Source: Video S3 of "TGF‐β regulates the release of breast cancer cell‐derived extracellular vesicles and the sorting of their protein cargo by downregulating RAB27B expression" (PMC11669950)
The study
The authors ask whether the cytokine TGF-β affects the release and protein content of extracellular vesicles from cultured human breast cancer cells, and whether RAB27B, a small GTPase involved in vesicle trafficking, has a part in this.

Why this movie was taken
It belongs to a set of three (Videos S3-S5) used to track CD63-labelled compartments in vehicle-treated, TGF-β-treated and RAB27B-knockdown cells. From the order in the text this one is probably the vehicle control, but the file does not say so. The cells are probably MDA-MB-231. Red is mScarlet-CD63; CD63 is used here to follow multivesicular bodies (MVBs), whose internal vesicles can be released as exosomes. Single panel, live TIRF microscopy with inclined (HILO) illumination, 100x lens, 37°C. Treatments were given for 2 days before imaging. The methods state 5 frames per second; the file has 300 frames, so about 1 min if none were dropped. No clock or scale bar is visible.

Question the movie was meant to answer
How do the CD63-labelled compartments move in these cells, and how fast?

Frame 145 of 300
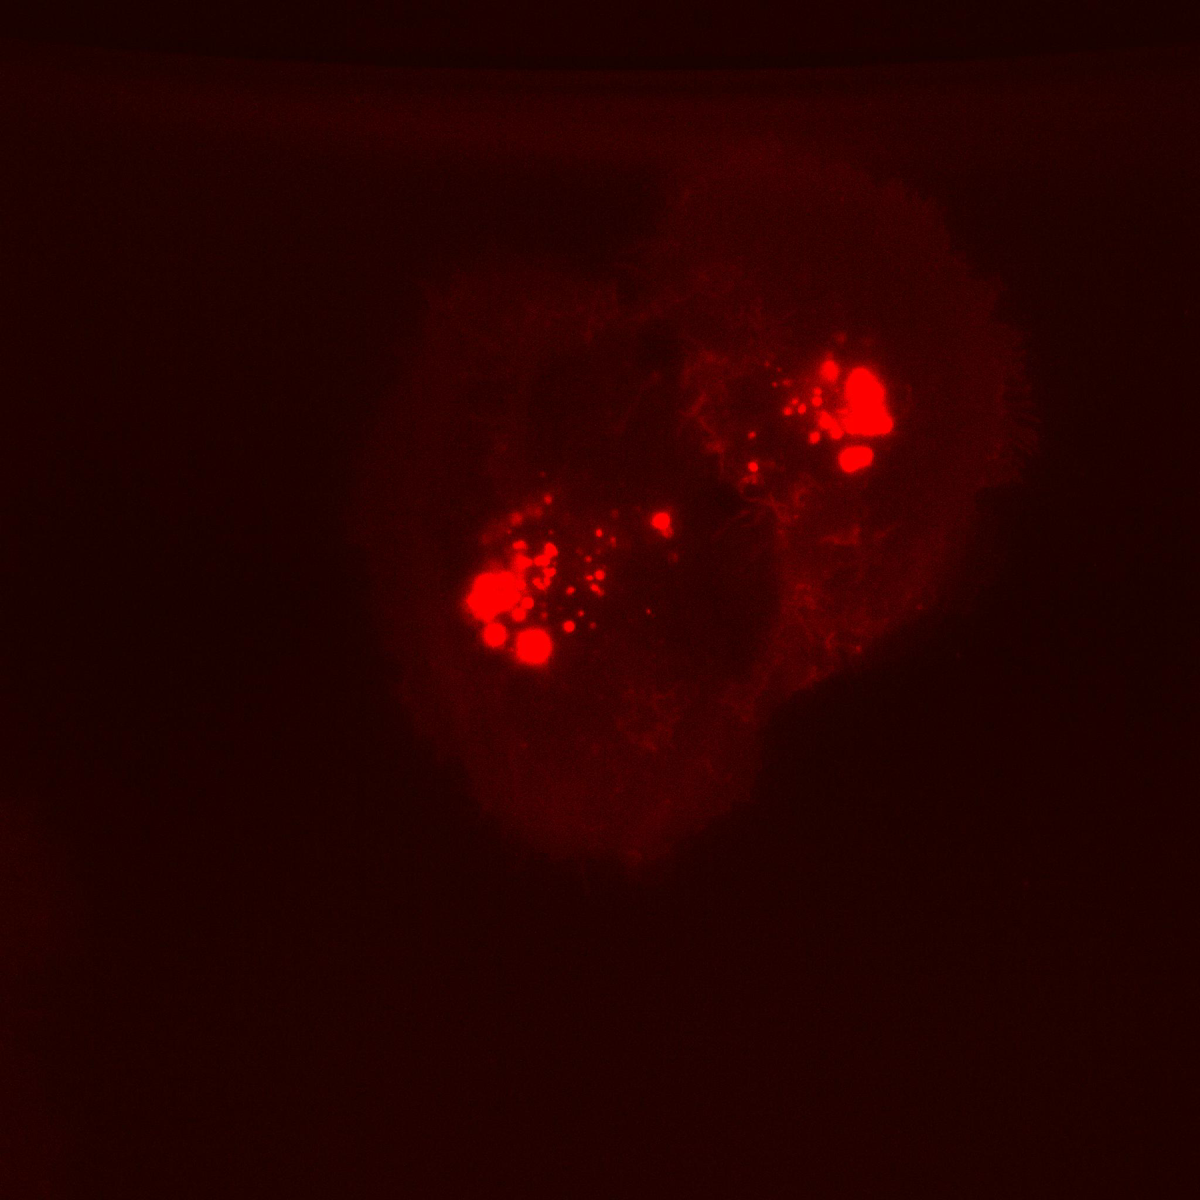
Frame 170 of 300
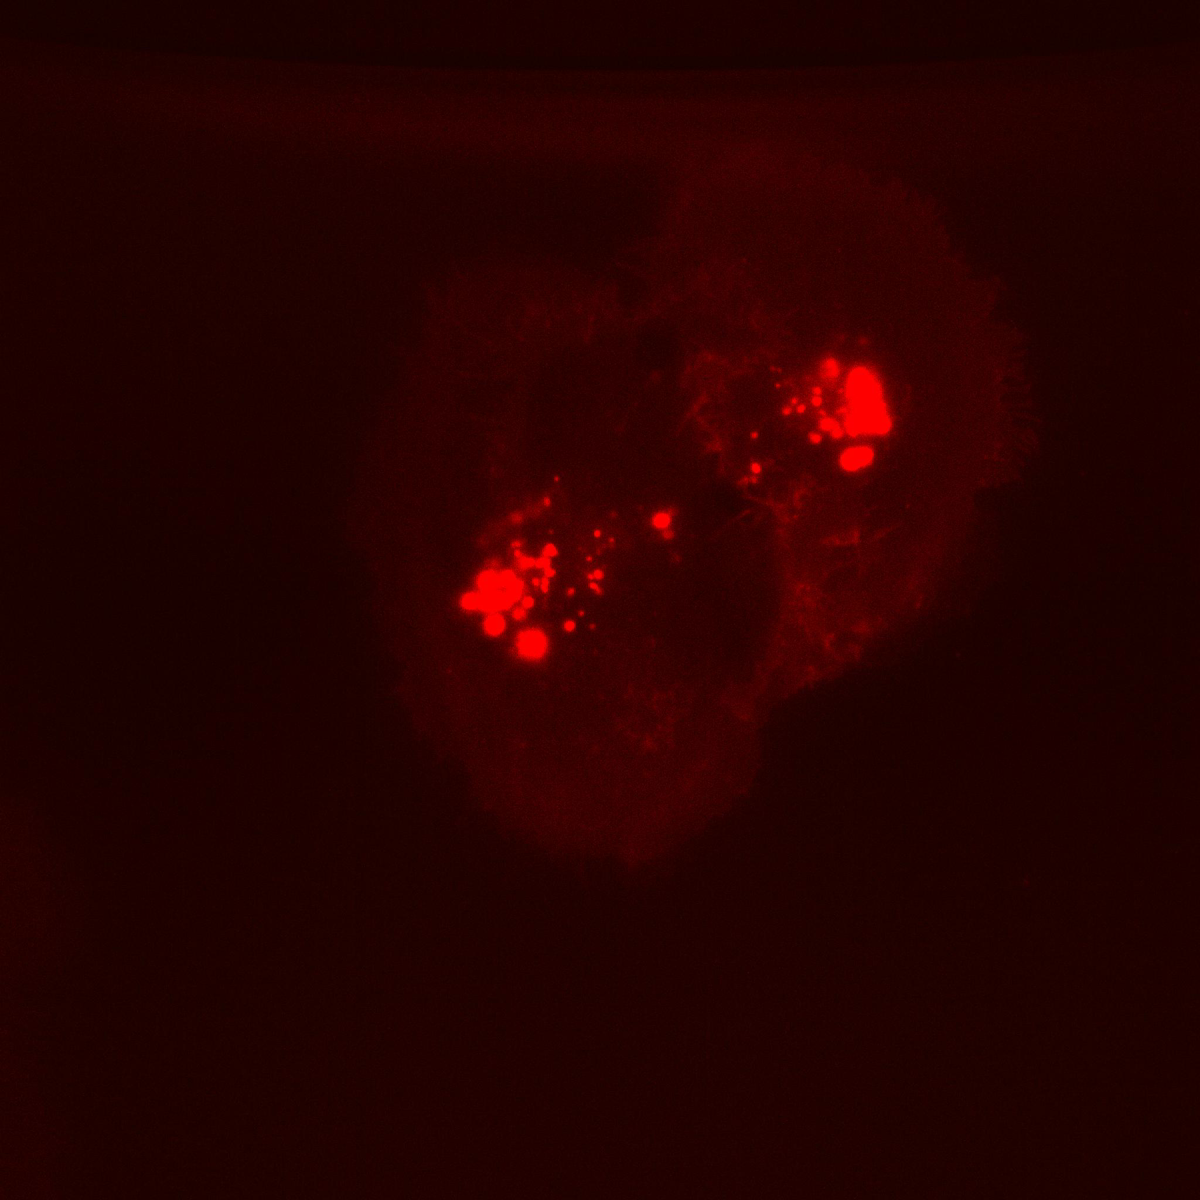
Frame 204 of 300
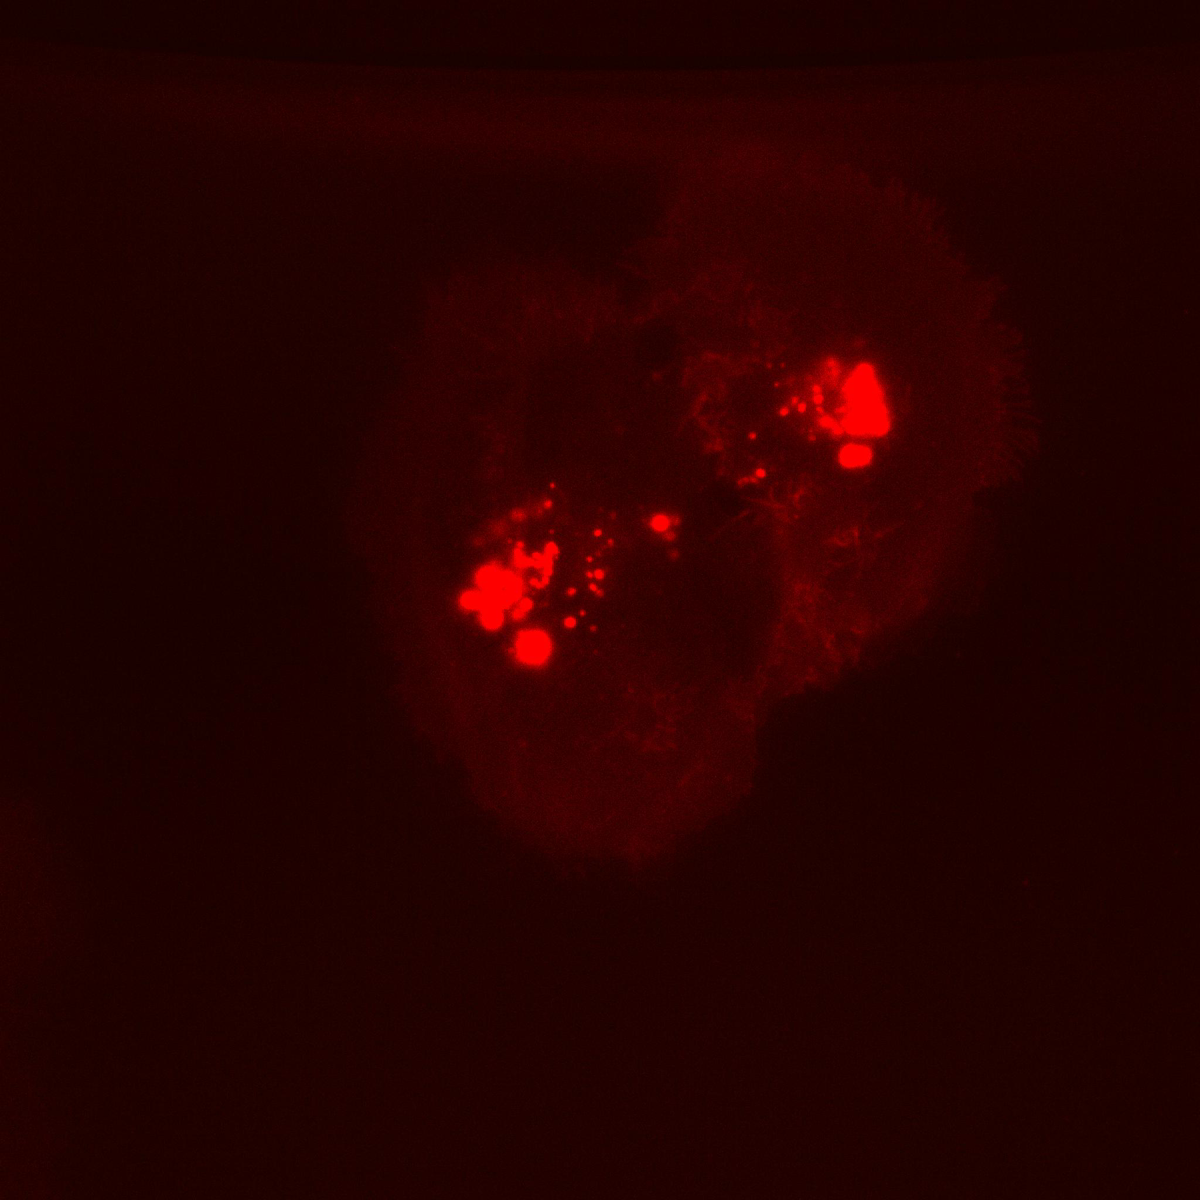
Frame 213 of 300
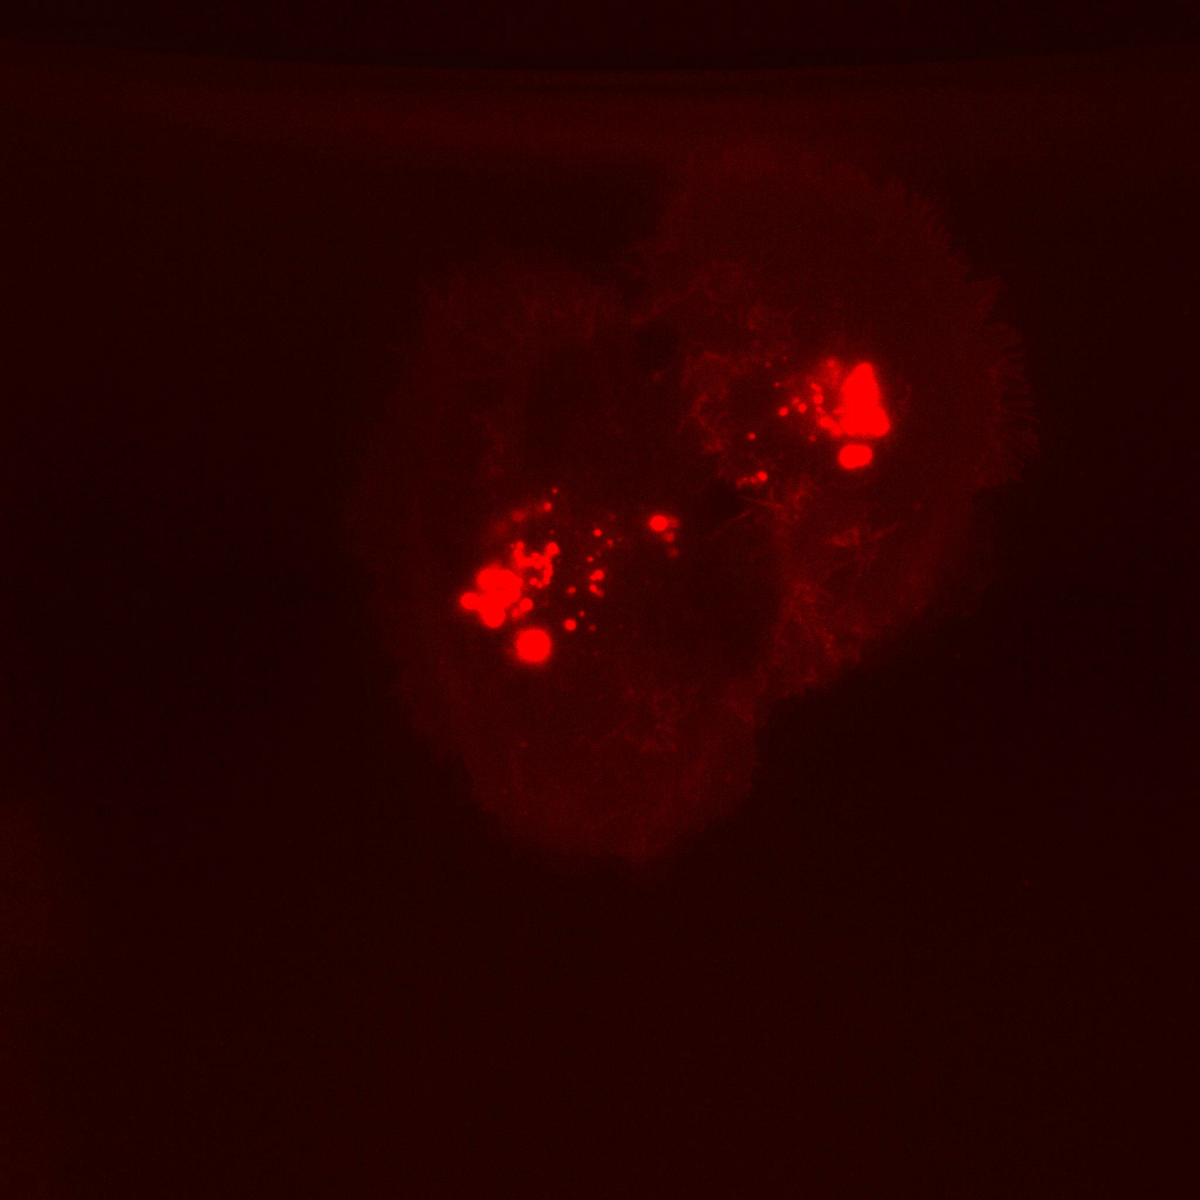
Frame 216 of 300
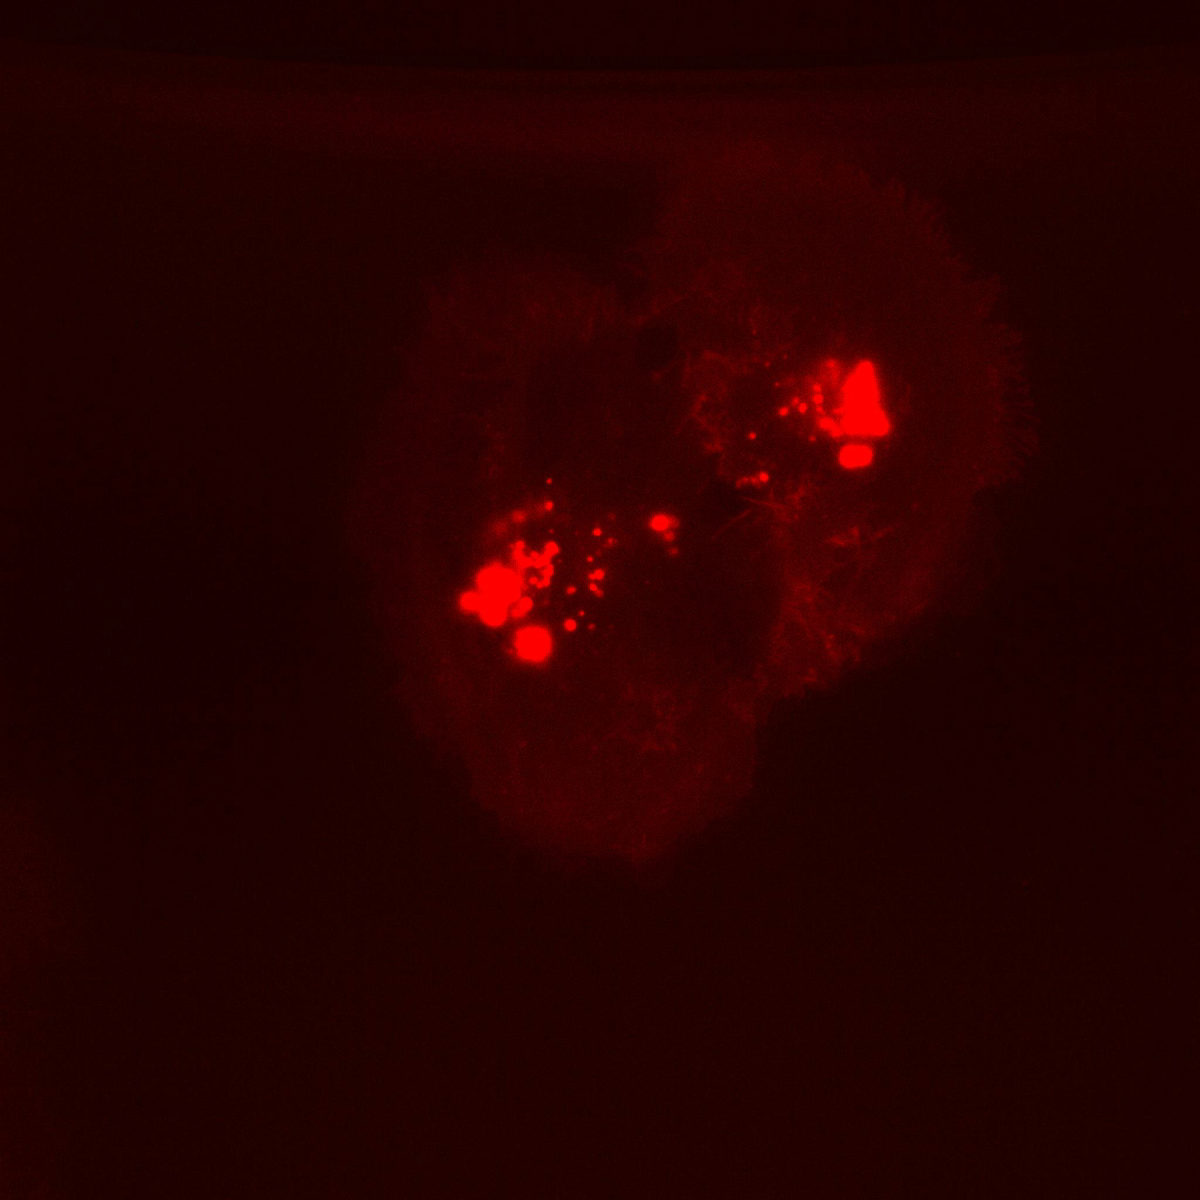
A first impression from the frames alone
A running CD63 compartment turns into a wide, stationary, fading patch: candidate plasma membrane fusion without a docking pause. Frames and earlier notes: the compartment stays near one place for much of the movie, then runs about four of its diameters in about 1 s. It changes within about 0.2 s (frames 157-158) to a patch nearly twice as wide, with total signal unchanged at first and then roughly halved. The patch stays put and is gone by about frame 188, while neighbours stay sharp. Established knowledge: CD63 can spread in the plasma membrane after MVB or lysosome fusion, and RAB27 proteins are usually linked to docking first. Inference: if this is fusion, it came straight after a run with no resolved docking pause, and its signal was lost far sooner than the roughly 107 s mean for CD63-pHluorin in HeLa cells (PMC5839777). It could therefore be a small lysosome-like or transport carrier rather than a classical exosome-releasing MVB. The conserved signal during widening argues against simple loss, but sudden defocus can also conserve integrated signal.

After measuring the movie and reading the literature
A moving endosome probably leaves focus; fusion unsupported
One small CD63-labelled compartment runs across the cell and abruptly turns into a wide dim patch, but the patch keeps most of its light, does not keep spreading and briefly sharpens again, which fits leaving the focal plane better than emptying into the cell membrane.

Cells release exosomes when a multivesicular body fuses with the surface membrane. The first reader proposed one such fusion straight after a run, with no docking pause. What is seen is real, one event in one cell, but fusion is not supported.

First, what is missing or failed. There is no axial measurement or pH reporter, so the cause is inferred. Two supports in my first version fell: a residue moving on after frame 187 was no better than 8 of 16 blank blocks, and the dark-centred ring was not confirmed.

A lone CD63 spot sits at the edge of the dark nuclear region for about 30 s, then runs about 30 pixels in 1.4 s. From frame 156 to 159 its width triples (sigma 1.8 to 5.6 px) while total light is kept (2802 to 3755). The patch then stays in place until frame 186, losing 32% of its light. Neighbours remain sharp and no frames are repeated.

Membrane spreading should keep widening the patch. Over 28 frames sigma squared changes by 0.06 +/- 0.10 px2 per frame. Synthetic patches in real blank frames show that this test works: a constant width reproduces the value, while spreading at 0.25 px2 per frame or more did so in 0 of 40 runs at each rate. Width also falls to about 4.2 px at frames 163-164 as the peak brightens; constant width gave this in 0 of 40 runs.

The pHluorin movies S1 and S2 are an imperfect fusion reference. Only 34 of 99 accepted flashes widen at conserved signal, and some fade without widening, so lack of spreading alone does not exclude fusion. Four S1 flashes stay wide for 8-12 frames, one without growth. None reaches the 29 frames of the target.

Leaving focus is the simpler reading, about 80%. One neighbour changes width at nearly constant total light. In S3-S5, 8 of 14 scan candidates look clean by eye, and 6 of those 8 sharpen from a wide state, which fusion cannot do. The scan missed the target itself. Inclined illumination can light spots off the surface (inference). Fusion into a confined patch remains at about 8%.

The paper uses these movies only for track speed (Fig. 4g) and scores fusion with pHluorin-CD63 (Figs 1h, 2f). Departure of CD63 compartments along Z without fusion is already described in beta cells (PMC11605659). The 107 s HeLa signal (PMC5839777) uses another reporter. For this movie, a width step with mScarlet-CD63 alone should not be scored as fusion.

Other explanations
(1) Full fusion with CD63 spreading freely in the membrane, about 4%. For: sudden widening at conserved signal, later fading. Against: no spreading for 28 frames, re-narrowing. Some S1 flashes do spread: (743,464) goes 1.9, 3.8, 8.1, 8.7 px. But spreading is not universal: by a loose criterion 40 of 67 S1 flashes widen, by a stricter one 27 of 66 in S1 and 7 of 33 in S2; several, such as (723,273), stay at 1.4-1.5 px while fading. So lack of spreading alone does not rule out fusion; widening followed by arrest is what is unusual. (2) Fusion leaving a confined patch or trapped vesicles, about 8%. For: 4 of 27 widening S1 flashes hold a wide patch for 8-12 frames, one, (426,566), without growth (slope -0.44 px2/frame). Against: none of 34 widening flashes in S1-S2 reaches 29 frames, and a confined patch should not re-narrow. pHluorin and mScarlet differ in brightness and bleaching, so durations are only roughly comparable. (3) Shape change, fragmentation or tubulation into unresolved carriers, about 5%: no separate particles resolved. (4) Motion blur alone, about 1%: patch is stationary 28 frames. (5) Global focus drift, bleaching, saturation or file artefact, about 2%: neighbours stay sharp, frame differences are flat, spot peak below 255; block compression may shape the fine detail.

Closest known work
Nearest: PMC11605659 (opened, passages): in beta cells under TIRF most CD63 compartments make brief visits (about 2 s), and undocking includes leaving along XY or Z without fusion. Same: leaving the plane. Differs: cell type and intensity rather than width. What is left as new: only one example with width measured, which is not a new biological finding. PMC5839777 (opened, passages): HeLa CD63-pHluorin, mean signal 106.55 s, VAMP2 2.12 s; different reporter, so the first reader's duration comparison is not direct. PMC5525284 (opened, passages): fusion modelled as lateral diffusion with release, allowing a static portion. PMC7190671 (opened, passages): dual pHluorin-CD63-mScarlet reporter; bright pH-insensitive tags limit seeing fusion. PMC10511056 (search result only, not opened): docked and undocked granules fuse in parallel, so fusion without docking is itself known in another system.

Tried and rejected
Withdrawn after testing: the residual patch moving on after f187, and the dark-centred blur ring. Withdrawn as too strong: 'flashes spread as fusion should', since 40 of 67 or 27 of 66 S1 flashes do by two criteria and 7 of 33 in S2. Free-background fits gave false widths of 8-10 px and were replaced. The transition scan is truncated, missed the target, and 6 of 14 candidates are not clean. Neighbour fits after about f246 jumped to a bright cluster and are ignored; that neighbour's signal also varies between about 2800 and 5000 in single fits. S1 candidates that are bright moving bodies were filtered out. The first S2 run ran out of memory and was repeated. A defocus literature search found nothing useful.

